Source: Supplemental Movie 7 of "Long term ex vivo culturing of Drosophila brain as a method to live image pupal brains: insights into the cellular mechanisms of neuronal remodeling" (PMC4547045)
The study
The authors dissect brains from early Drosophila pupae, keep them alive in culture medium containing the steroid hormone ecdysone, and film mushroom body γ neurons, which are remodeled during metamorphosis.

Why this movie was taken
Labeling all γ neurons does not resolve single axons, so a few were labeled as a MARCM clone, with membrane-bound mCD8-GFP driven by GMR82G02-Gal4. No mutation or drug is described for this clone. One grayscale panel; white is the GFP signal, with weak signal and high background expected. Frames are two-photon z-stack images, one every 15 min for 9.5 h; the brain was dissected at 6.5 h after puparium formation. The first frame is a title card; afterwards the printed clock gives hours:minutes in culture. A yellow arrowhead appears in at least the last frame; its meaning is not stated for the movie. No scale bar is visible in the frames seen. The matching figure concentrates on the dorsal lobe, but no lobes are labeled here.

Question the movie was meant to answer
Does the appearance of individual γ axons change over time in culture, and if so how, where and when, and do axons of the same bundle behave alike?

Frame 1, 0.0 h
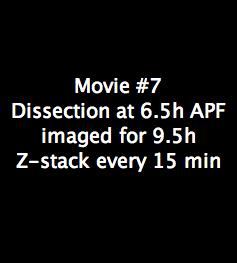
The mushroom body γ neurons are about to dismantle their larval wiring, though this opening title card shows no cells yet. In the larva, each γ neuron sends dendrites into the calyx and one axon down the peduncle, which splits into a dorsal and a medial branch. From studies in intact pupae, the steroid ecdysone acts through the nuclear receptor EcR-B1, which glial TGF-β signalling helps to induce. The neurons then lose their microtubules and fragment their dendrites and both axon branches back to the peduncle, while glia engulf the debris. Axon pruning is largely complete by about 18 h after puparium formation (APF), and a medial-only adult branch grows later.

The card gives dissection at 6.5 h APF and 9.5 h of filming, so the brain would nominally reach about 16 h APF if development keeps pace in culture. At dissection, axons are expected to be mostly continuous, with dendrites already breaking down. Membrane-bound mCD8-GFP in a few clonal neurons outlines individual axons, so a swelling or gap can be assigned to one axon. The test is whether axons in a shared bundle, exposed to the same hormone, swell, break and disappear together or each on its own schedule.

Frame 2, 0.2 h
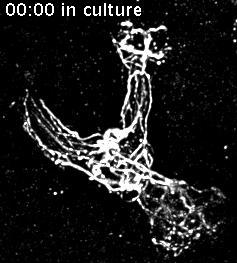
The γ neurons enter culture with their axons still largely connected, so this clone sets the pre-fragmentation baseline at clock 00:00, about 6.5 h APF. Several roughly parallel axons run up what is probably the dorsal lobe and end in a thick, branched tuft. The fibers curving away from the crowded branching region are probably the peduncle, and the broad mesh on the opposite side is probably the medial lobe. No cell bodies are evident to confirm this layout.

The axons already differ within one bundle: the outer dorsal axons look smooth and continuous, while some inner ones are thinner and beaded. Puncta lie around the dorsal tuft and are denser in the presumed medial mesh. These could be early pruning swellings and fragments, or normal larval boutons joined by membrane too thin or dim to detect. A single time point cannot show which, so persistence, growth or separation of the beads will be the test.

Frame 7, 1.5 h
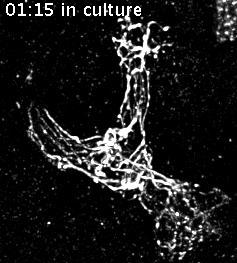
The γ axons are still mostly intact along their shafts 75 min into culture (nominally about 7.75 h APF), while their terminal branches are the first part to change. In the dorsal tuft, the thick terminal pieces at the tip resolve into smaller puncta from about 00:45, the membrane on one side thins into open loops, and one branch now arcs out to a bulbous end. The presumed medial mesh also looks more punctate, though small shifts in depth could contribute there.

The dorsal shafts keep their earlier difference: outer axons remain traceable, and the inner ones are beaded with no clear new break. Persistent beading without separation does not yet distinguish larval varicosities from pruning swellings. The peduncle fibers hold their arrangement.

Loss of cytoskeletal support in the fine terminals could explain this early change, but membrane-bound GFP cannot show microtubules, and ordinary terminal motility remains possible. Lasting gaps would favor pruning.

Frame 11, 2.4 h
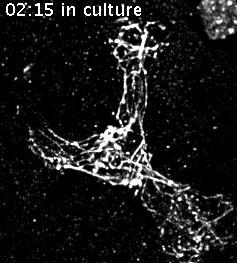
The γ axons hold their main shafts through 02:15 (nominally about 8.75 h APF), so axon-wide fragmentation has not begun. The outer dorsal axons remain traceable from the branching region to the tuft. The inner ones look thinner and still beaded, without a convincing lasting gap. The tuft keeps the loops it opened earlier, so that change was not brief motility. Its arcing branch now looks thin just before its bulbous end, but only in the latest time point, so this is a candidate break at most.

In the presumed medial lobe, puncta rearrange while long, thin processes at the far edge become easier to follow, which weakens my earlier suggestion of progressive breakup there. The peduncle axons seem to shorten together, more likely because the tissue is shifting through the imaged volume than because they are retracting. Hormone-driven disassembly may be under way inside the axons, but their membranes still largely hold together.

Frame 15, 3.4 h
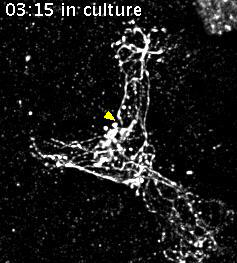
Inner dorsal γ axons now look thinner and more beaded than their outer neighbours, so axons in one bundle begin to differ, although lasting breaks among the inner ones cannot be shown. Between 02:15 and 03:15 (nominally about 9.75 h APF), inner strands that were beaded but traceable turn into rows of rounder puncta, especially near the lobe base; membrane links too thin or dim to detect may still join them. The outer axon on the peduncle side carries a round swelling on its lower shaft from 02:30 and looks broken at 03:00, but is traceable again at 03:15 with the round body now beside it, so that gap is not a lasting break.

In the tuft, the arcing branch is now separate pieces, which supports the candidate break. The arrowhead, present from 02:30, points to where this outer axon's lower shaft meets the lobe base. Bulbs there round up and stand apart; these could be axonal swellings or detached fragments. Local cytoskeletal loss probably lets membrane bead before it severs.

The long medial processes fade into dots mainly at the end, so depth could contribute. The peduncle's thickest fiber persists.

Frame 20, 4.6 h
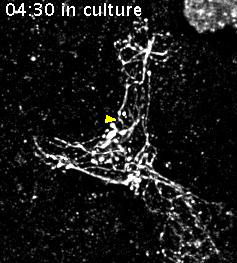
The dorsal axons keep changing piecemeal, with terminals ahead of main shafts, through 04:30 (nominally 11 h APF). In the tuft, the arch at the tip opens and is scattered puncta by the end, while the thick trunk and its side branches hold. The medial-side outer axon still carries a bulb that has stood at its upper end since about 02:30, and its shaft below turns thin and beaded. This could be an end left by a break from the tuft or a swelling with a dim connection. The peduncle-side outer axon stays continuous for most of its length, with the earlier round body still beside it, although a swelling develops on its shaft near the arrowhead. Its upper end steps across the bundle and runs straight into the tuft's trunk, so shaft and trunk may belong to one axon.

Inner strands are faint but partly traceable, so they are not clearly severed. Between the lobes, thick clumps look like separate round bodies, through local swelling, severing or a change in depth. The long medial processes are also traceable again, which favors depth over loss, and the peduncle persists.

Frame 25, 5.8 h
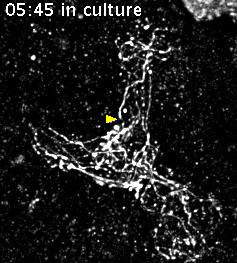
The γ axons keep dismantling branch by branch through 05:45 (nominally about 12.25 h APF). In the dorsal tuft, the outer branches below the tip give way to puncta, and the thick trunk narrows unevenly from about 05:15 while its cross-branches persist. The peduncle-side outer axon now ends at the arrowhead, with a gap before the bulb below; a thin thread still crossed there at 05:30. If the gap lasts, it marks a local break that leaves the distal shaft intact up to the tuft, arguing against steady retraction from the tip. Its medial-side neighbour keeps its upper bulb, but its shaft is smoother again, so its earlier beading has not progressed.

In the peduncle, the smooth lower bundle becomes studded with swellings from about 05:15. In intact pupae this part of the γ axon is spared from pruning (PMC9880076), so a swelling alone is weak evidence of coming fragmentation. In the presumed medial lobe, the main fibers are beaded but largely traceable, and the fine mesh is no sparser than at 04:30. Many round bodies between the lobes now appear as a linked mesh, so depth can mimic separation there.

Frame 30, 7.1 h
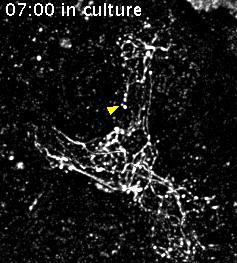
The peduncle-side outer axon is now disconnected along part of its dorsal shaft, and its loss spreads from the break toward the tip. The gap first suspected at 05:45 stays open through 07:00 (nominally 13.5 h APF), supporting local severing. The broken end lies farther up beside the round body: the stretch from the cut end to the trunk loses roughly a third of its length, and its lower part is beaded at 07:00. The cross-branches in the tuft survive; the trunk seems to part from them at 06:15-06:30, when the whole field is dim, and rejoins by 06:45. Beading followed by piecemeal removal could shorten the severed piece in this way. Glial uptake is a possible contributor, but glia are unlabelled.

At the dorsal lobe base, the thick diagonal strand thins between 06:00 and 06:30 and remains a chain of round bodies, so some local breakup probably occurs there. The medial-side outer axon is fainter but still traceable, so neighbours exposed to the same culture hormone keep separate schedules. In the peduncle, the lower bundle persists and parts look smooth again, so its swellings did not progress to breaks. The main fibers of the presumed medial lobe also persist.

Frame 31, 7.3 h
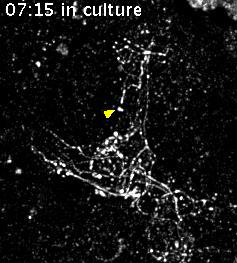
The peduncle-side axon remains severed over these 15 min (nominally about 13.75 h APF). Its gap is still open, and the body at the arrowhead now stands slightly apart from the shaft above, so another small piece may be pinching off. That shaft looks smooth again, so the beading seen at 07:00 has not advanced steadily. It continues through its side step into the thick trunk, so shaft, trunk and surviving tuft branches may together form one detached distal piece of axon.

In the tuft, the small peduncle-side loop looks like separate puncta while the trunk and main cross-branch hold. Clumps between the lobes look more separated, and the fine medial mesh is harder to follow. However, the tissue has shifted and every region, including the peduncle, is dimmer than at 07:00, so these changes cannot be read as fragmentation. The medial-side axon stays thin but traceable. The lower peduncle bundle and the main medial fibers stay continuous, so timing still differs between axons and between their parts.

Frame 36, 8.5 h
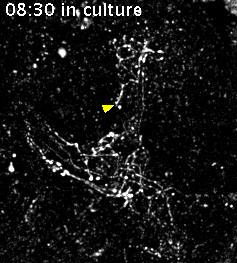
The presumed medial lobe now loses its fine terminal network, while the severed dorsal axon changes little, through 08:30 (nominally 15 h APF). By 08:15 the medial lobe's bright area is less than half that at 07:30, against a fall of about a quarter in the peduncle, and only the main fibers as far as their fork remain easy to follow above scattered puncta. Fragmentation and clearance of fine terminals before the thicker stem could produce this; unequal depth across the tissue may exaggerate it, and all signal is dim at 08:30.

The severed peduncle-side dorsal axon breaks down stepwise. Its terminal body rejoins the shaft at 07:30-07:45, then rounds up and stands apart from 08:00, consistent with membrane pinching off at the cut end. The shaft above keeps its step into the trunk. The small tuft loop and the clumps between the lobes look linked.

In the peduncle, near the lobes, a thick stretch of one middle strand resolves by 08:00 into two round bodies that persist, probably through local beading, while the lower bundle stays continuous. The diagonal chain looks faint where it meets the dorsal shafts. The medial-side axon shows a gap low on its shaft only at 08:30, so dimming could explain it.

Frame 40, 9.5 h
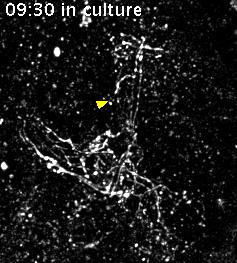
The severed peduncle-side axon loses another short piece of its shaft by 09:30 (nominally 16 h APF), again by beading and then separating. Its lower part beads from 08:45, and by the end a gap divides the smooth remnant from the round body at the arrowhead. The remnant still steps into the trunk, so this fits piecemeal loss at the cut end better than smooth retraction. In the tuft, the small loop opens after 09:00 into short pieces, possibly only a change in depth, while the trunk and main cross-branch persist.

The medial-side axon is continuous again from 08:45, so its gap was not a break, and it can now be followed past its upper bulb toward the tuft, so that bulb is more likely a swelling than a cut end. The diagonal chain reconnects thinly to the dorsal shafts.

The peduncle recovers its earlier brightness and its lower bundle stays continuous, but the presumed medial lobe does not recover: its main fibers persist to their fork and its fine network remains scattered puncta. Loss in the lobes with sparing of the peduncle matches pruning in intact pupae. Pruning is incomplete and unsynchronized between bundle neighbours, perhaps because local cytoskeletal failure sets each axon's timing under a shared hormone; slower development in culture could also contribute to the incompleteness.

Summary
Larval γ axons are dismantled during metamorphosis. In intact pupae, ecdysone acting through EcR-B1 triggers loss of microtubules, then fragmentation and glial clearance of the dorsal and medial branches, while the peduncle is spared (PMC9880076). Membrane GFP shows only the shape changes here, and the lobe identities are inferred from the layout. At the start (nominally 6.5 h APF) the main dorsal shafts are largely continuous, although some inner ones are already beaded. Through 02:15 the shafts hold while the fine terminals rearrange, and the tip arch breaks into puncta by 04:30. The peduncle-side outer axon of the dorsal lobe carries a swelling on its lower shaft from 02:30 and is broken near the lobe base by 05:45. The stretch above the cut loses roughly a third of its length by 07:00, then changes little apart from short pieces at the cut end through 09:30 (nominally 16 h APF). Its medial-side neighbour becomes thin but stays traceable, as do the tuft's trunk and main cross-branch. From about 07:30 the presumed medial lobe loses its fine network while its main fibers persist. Between about 02:30 and 09:30, bright area falls by about 70% in the dorsal shafts and 60% in the medial lobe but by less than 10% in the peduncle, so bleaching alone does not explain the loss, although unequal depth may contribute. Pruning is stepwise and incomplete; culture may slow it. Several apparent breaks reversed, so changes in depth or brightness can mimic fragmentation.

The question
Partly answered. Individual axons do change: terminals fail early, then one dorsal shaft swells, breaks locally and loses pieces from the new end. The clearest sequence is the peduncle-side outer axon, traceable at 02:15, swollen from 02:30, broken by 05:45, about a third shorter at 07:00 and missing another short piece at 09:30. Axons of one bundle do not behave alike, because the medial-side neighbour remains traceable over the same hours. Parts of the neurons differ too: the fine medial network is largely reduced to puncta late, whereas the peduncle persists. The inner dorsal axons are less certain, since apparent gaps there often closed again. One clone in one brain, with fading signal and shifting depth, cannot establish how general this is or what causes the different timing.

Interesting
1. The severed dorsal shaft steps across the bundle into the tuft's trunk and stays joined to it through 09:30. The simplest reading is that shaft, trunk and surviving tuft branches are one detached distal piece of axon that outlives its separation by nearly 4 h. However, several shafts met at this crossing at the start, so the trunk may carry another axon that merely touches the remnant. The link is clear, but membrane continuity is not. Photoactivating a fluorophore in the trunk of a single-cell clone would show whether it enters the remnant.

2. Thick branches outlast fine terminals, in the dorsal tuft and again in the presumed medial lobe. Thicker branches may keep microtubules longer, but a thin branch also fades from view sooner. I am moderately sure of the order and unsure of the cause. Two-channel imaging with a microtubule marker would test it.

3. Swellings also appear on the lower bundle of the peduncle at about 05:15, partly smooth out, and lead to no visible break, although this region is not expected to be pruned. Swelling may therefore be reversible or a response to culture, and a poor predictor of severing. Confidence is moderate, because several axons overlap and depth shifts. Filming clones that cannot respond to ecdysone under the same conditions would show which swellings belong to pruning.

